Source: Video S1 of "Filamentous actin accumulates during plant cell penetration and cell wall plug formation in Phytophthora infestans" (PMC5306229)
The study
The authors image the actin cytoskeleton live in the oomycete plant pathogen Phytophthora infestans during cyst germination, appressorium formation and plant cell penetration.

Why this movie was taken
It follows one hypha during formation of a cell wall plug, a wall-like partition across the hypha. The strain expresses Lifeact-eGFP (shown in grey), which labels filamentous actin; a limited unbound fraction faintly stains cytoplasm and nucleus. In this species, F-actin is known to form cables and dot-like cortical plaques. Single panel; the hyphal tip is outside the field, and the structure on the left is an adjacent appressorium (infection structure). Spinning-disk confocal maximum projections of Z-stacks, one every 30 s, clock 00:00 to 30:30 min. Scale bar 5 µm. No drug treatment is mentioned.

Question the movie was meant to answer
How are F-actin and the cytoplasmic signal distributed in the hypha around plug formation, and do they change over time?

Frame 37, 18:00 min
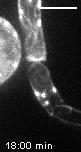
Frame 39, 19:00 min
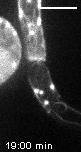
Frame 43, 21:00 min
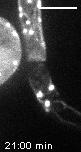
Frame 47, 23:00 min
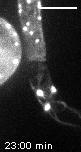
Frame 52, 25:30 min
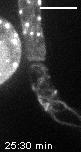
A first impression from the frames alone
Lower-segment plaques become fewer and brighter, then are lost one after another within about two minutes. Frames: two plaques coalesce or overlap by frame 41-42, and the remaining three look larger and brighter through frame 47. They then fade sequentially where they stand in frames 48-51, while plaques in the upper segment and appressorium persist. Inference: turnover stalls and plaques over-accumulate actin before collapsing, perhaps from falling ATP, ion change or loss of turgor in an isolated compartment. Bleaching does not explain a one-sided loss.

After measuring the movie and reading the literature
Sealed-off actin dots brighten, then vanish (already published)
In one hypha of the late-blight organism, the three actin dots left behind a new cell-wall plug gain signal and then fade within about two minutes while dots on the other side persist, and the source paper already describes and plots this from the same hypha.

The cause proposed by the first reader cannot be tested in these movies: there is no energy, ion or turgor reporter, no bleaching of single plaques, and only projections. What follows concerns one hypha.

Oomycete hyphae carry long-lived dots of filamentous actin called plaques. When a germ tube of Phytophthora infestans abandons its base, it builds a wall plug and leaves a small remnant of cytoplasm behind it.

The observation holds. Four basal plaques become three bodies when two on the left wall run together in frames 39-41, and all three then fade in order right, left, bottom. Three of three lose more than half their signal by frame 51, while none of six upper and none of four appressorium sites is below half at frame 52. The brightening is real but uneven. The right plaque, which never merges, gains 1.5- to 1.8-fold depending on method; the bottom one about two-fold, with a small neighbour absorbed; the left body is mostly the sum of two plaques. The group sum rises about 60%. Saturation makes these lower bounds. Bleaching does not fit, but the controls are not perfectly flat: two upper sites halve slowly over frames 38-49 with no rise first, and the upper region dims.

Accumulation before loss is therefore seen; stalled turnover is not. Sealing may not be the whole trigger. The basal curve in the paper rises a few minutes before its plug-completion mark. In the retraction movie, with no plug yet, one of two edge plaques brightens from about 5,200 to 8,000-9,200 and falls to 1,854 in one interval, while its neighbour persists. That is a hint from one plaque beside a bright cable. Plaques may also collect probe freed from the shrinking cytoplasm, whose signal falls as they brighten, but saturation prevents a budget.

The source paper already contains the finding. It states that in about half the hyphae the remnant's plaques show a specific, rapid increase in intensity before they disappear. Fig. 3a-g is this hypha, and Fig. 3j plots three basal plaques doubling near 22-23 min and ending near half, against seven apical plaques that peak near 120%. My measurements agree in shape. Fig. 4 shows that the compartment is cut off; Fig. 1 shows wall stains only.

No independent report was found in the searches. The nearest parallel I opened is actin foci after ATP depletion in pollen tubes, which are stable, unlike these. What is left over, the merging, the order of loss and a drift that reverses near frame 42, is one hypha's detail. The result is sound and already published, so it scores low.

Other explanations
1) Merging only: fails for the right plaque (1 of 3 bodies is clean), but explains most of the left one. About 5% as the whole account.
2) Leaving the Z-stack: unlikely, as nearby strands and cortex stay visible and 3 of 3 fade in place within 2 min; slices not available. About 7%.
3) Bleaching or lamp change: 0 of 10 control sites are below half at frame 52. Slow dimming of two upper sites shows some wider decline, but with a different time course and no preceding rise. About 3%.
4) Plaques collect probe or actin freed from the shrinking cytoplasm and release it as the remnant breaks up. For: signal just below the plug falls from about 36,000 to 18,600 (frames 25-49) while the total below the plug is about 65,000-74,000 in frames 40-49. Against: saturation prevents a budget, and over the longer span the total fell from about 95,000 to 65,000 during the early rise. About 35%, compatible with the main description.
5) Volume change alone: plaques move toward the plug and then partly back, but movement cannot brighten a single plaque 1.5-fold. About 5%.

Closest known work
PMC5306229 (source, opened): same hypha, same measurement, same apical control. Left as new: only the order of loss, the merging and the drift, each in 1 hypha.
PMC9796540 (opened in part): ATP depletion and acidification in pollen tubes lead to actin foci that coalesce. Same: actin gathers in dots in a failing tip-growing cell. Differs: foci are described as highly stable, and no sealed compartment is involved.
PMC9187236 (opened in part): plaques in the same marker line, function unknown; no swelling then loss in the passages read.
PMC3098242 (abstract only): retraction septa leave empty sections in Ustilago; no plaque data seen.

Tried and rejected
Merging only, bleaching and duplicate frames were tested and rejected as whole accounts. My first wording that control plaques 'stay flat' was too strong: two upper sites halve slowly. In MOESM2 the left edge plaque fluctuates between about 3,500 and 6,400; an inside plaque rises from about 3,500 to 6,500-6,900 by frames 27-30, so brightening there is not limited to one plaque; the object at (215,113) lies on a cable and was not used. The last lines of a check (cytoplasm medians, plug profile) were cut off and are not used. Searches 25-28, 34 and 35 found no second report; the group's earlier plaque paper was not in the index.

